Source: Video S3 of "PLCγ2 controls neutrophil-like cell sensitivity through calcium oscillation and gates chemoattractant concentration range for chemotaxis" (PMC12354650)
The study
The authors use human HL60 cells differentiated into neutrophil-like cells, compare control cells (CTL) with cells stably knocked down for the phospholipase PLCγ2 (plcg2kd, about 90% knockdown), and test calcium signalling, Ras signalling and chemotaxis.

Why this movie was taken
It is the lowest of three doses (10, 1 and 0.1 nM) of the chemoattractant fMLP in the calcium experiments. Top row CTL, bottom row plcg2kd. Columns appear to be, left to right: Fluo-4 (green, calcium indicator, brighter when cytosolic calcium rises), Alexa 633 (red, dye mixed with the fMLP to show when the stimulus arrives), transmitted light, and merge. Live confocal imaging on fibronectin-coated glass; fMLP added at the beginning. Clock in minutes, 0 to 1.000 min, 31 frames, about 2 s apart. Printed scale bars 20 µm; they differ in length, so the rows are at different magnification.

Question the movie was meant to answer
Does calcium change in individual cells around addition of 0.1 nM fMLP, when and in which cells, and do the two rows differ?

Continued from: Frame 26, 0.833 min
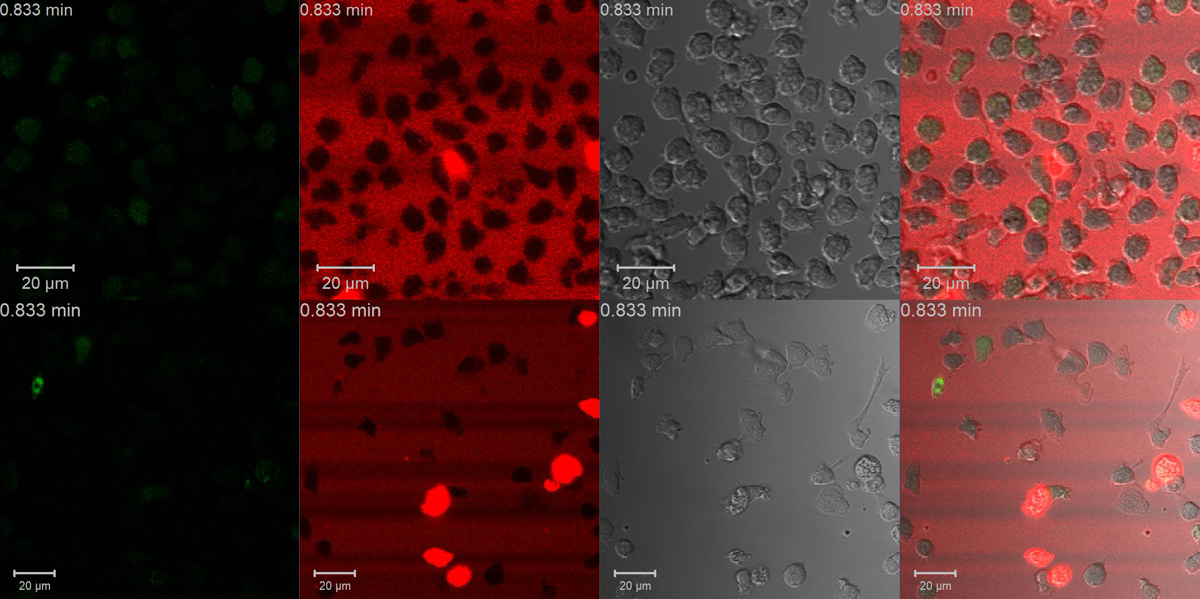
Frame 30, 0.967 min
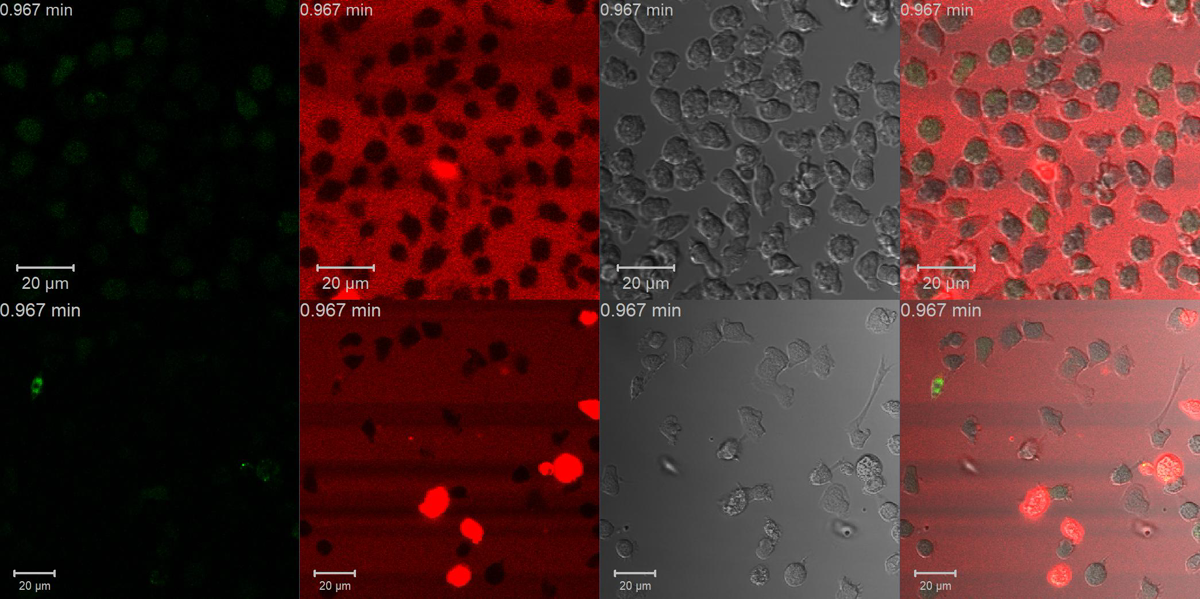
The upper-cluster PLCγ2-knockdown cell is now clearing its calcium: its Fluo-4 falls from about 0.867 min, and by 0.967 min roughly three-quarters of the rise is gone, though it is still brighter than its neighbours. Its dye-excluding silhouette persists, so neither lost focus nor gross membrane rupture readily explains the drop. A fast rise and slower fall within about 15 s fits a brief store release followed by SERCA and plasma-membrane pumping, although the trigger remains unknown.

The left-edge cell stays bright after more than 30 s, so the two cells probably handle calcium differently. A small Alexa 633 spot sits against its dark body, perhaps attached debris or local uptake; mild damage therefore remains possible. The Fluo-4 spot at the lower right again follows a dye-filled fragment and does not count as signalling.

Control cells extend and retract their margins without a distinct calcium rise. About 56 s after fMLP arrived, 0.1 nM has produced no widespread response in either population and, since the small early rise in a few knockdown cells, no further shared one.

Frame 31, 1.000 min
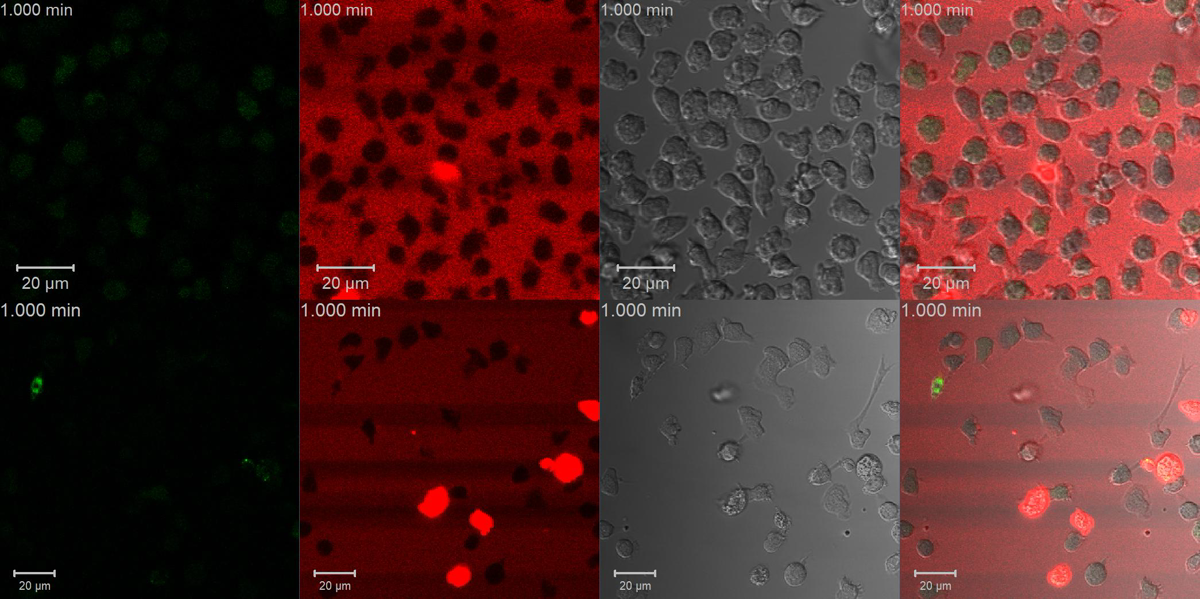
Neither population mounts a new calcium response in this last interval, about 58 s after fMLP arrived. The left-edge knockdown cell keeps its strong Fluo-4 without filling with Alexa 633, which fits continued entry or slow clearance but still does not exclude mild damage. The upper-cluster responder is close to its own level before the rise, though slightly brighter than its neighbours, so its calcium has nearly returned to rest. A dye-filled knockdown cell is carried several micrometres within 2 s, far too fast for crawling, with a dye-excluding cell moving beside it.

Control cells stay dim and intact while their margins keep changing. Over the minute, 0.1 nM fMLP evokes no clear calcium rise in the control cells that could be followed. In the knockdown population, four cells gave a brief rise together from 0.100 min, which fits weak receptor signalling in the most sensitive cells but could come from flow or ATP from leaky neighbours; later events were isolated. Probably too few receptors were engaged to drive detectable store release in most cells. PLCγ2 depletion therefore does not abolish calcium rises, but one field without a vehicle control cannot show that the knockdown cells are more responsive, or that PLCγ2 is dispensable.

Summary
In neutrophil-like HL60 cells, fMLP receptors signal through Gi; in neutrophils generally, phospholipase C then makes IP3, which releases stored calcium, and pumps clear it. Alexa 633 first shows the stimulus at 0.033 min in both populations, with most cells intact and excluding the dye; knockdown cells are fully bathed by 0.067 min. The inflow shifted control cells and probably swept away loosely attached knockdown cells, including two that were bright beforehand. No widespread calcium rise followed by 1.000 min.

Four of about twenty attached plcg2kd cells brightened together from 0.100 min, 2–4 s after dye arrival, peaked by about 0.200 min and had recovered by about 0.367 min. One rose about threefold; the other signals were weaker. Three touched or lay near dye-filled cells. Later, one upper-cluster cell rose mainly at 0.767 min and had nearly recovered by 1.000 min. A left-edge cell, already brighter than neighbours before fMLP, became much brighter from 0.433 min and stayed so, but this coincided with a return of focus. Control cells that could be followed kept nearly constant Fluo-4; their field brightened because more cells settled into the section. Cells in both populations kept changing shape.

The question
The movie answers partly. At 0.1 nM most cells in both rows show no detectable calcium change, whereas control cells in the companion 10 nM movie brighten widely within one or two frames of dye arrival. A small, nearly synchronous transient appears in a minority of plcg2kd cells (0.100–0.300 min), timed as a receptor response would be. No control cell shows an equally distinct rise, although displacement and defocus could hide small or early ones.

The rows therefore differ in this field: a few early plcg2kd responders against none among the controls followed. The difference cannot be assigned to PLCγ2. Responders are few, most lie near leaky cells, flow was not controlled, magnification differs and the baseline is short.

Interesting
1. Knockdown cells, not controls, gave the early shared rise, although losing a phospholipase might be expected to weaken it. Chance, flow, or altered sensitivity after PLCγ2 loss could explain this. Confidence is high that the cells rose together and low for PLCγ2 as the reason. Vehicle-plus-dye flow, pertussis toxin, more fields and PLCγ2 re-expression would test it.

2. Three early responders touch or lie near dye-filled cells. ATP from necrotic cells can act on neutrophil P2Y2 receptors [PMC11201259] and might add to a weak fMLP signal. Confidence is low, since the flattened responder has no leaky neighbour and other close cells stay dim. Apyrase, P2 blockers and single-cell lysis without fMLP would test it.

3. The flattened responder later narrows and becomes irregular, from about 0.467 min, while its Fluo-4 stays low. Cytoskeletal remodelling at low calcium, perhaps through Gi and PI3K or Rac, is possible. Confidence is moderate for the shape change and low for fMLP as its cause; the fuller dye-excluding silhouettes at that time are largely refocusing. Vehicle-only flow, z-stacks, an F-actin reporter and BAPTA loading would test it.

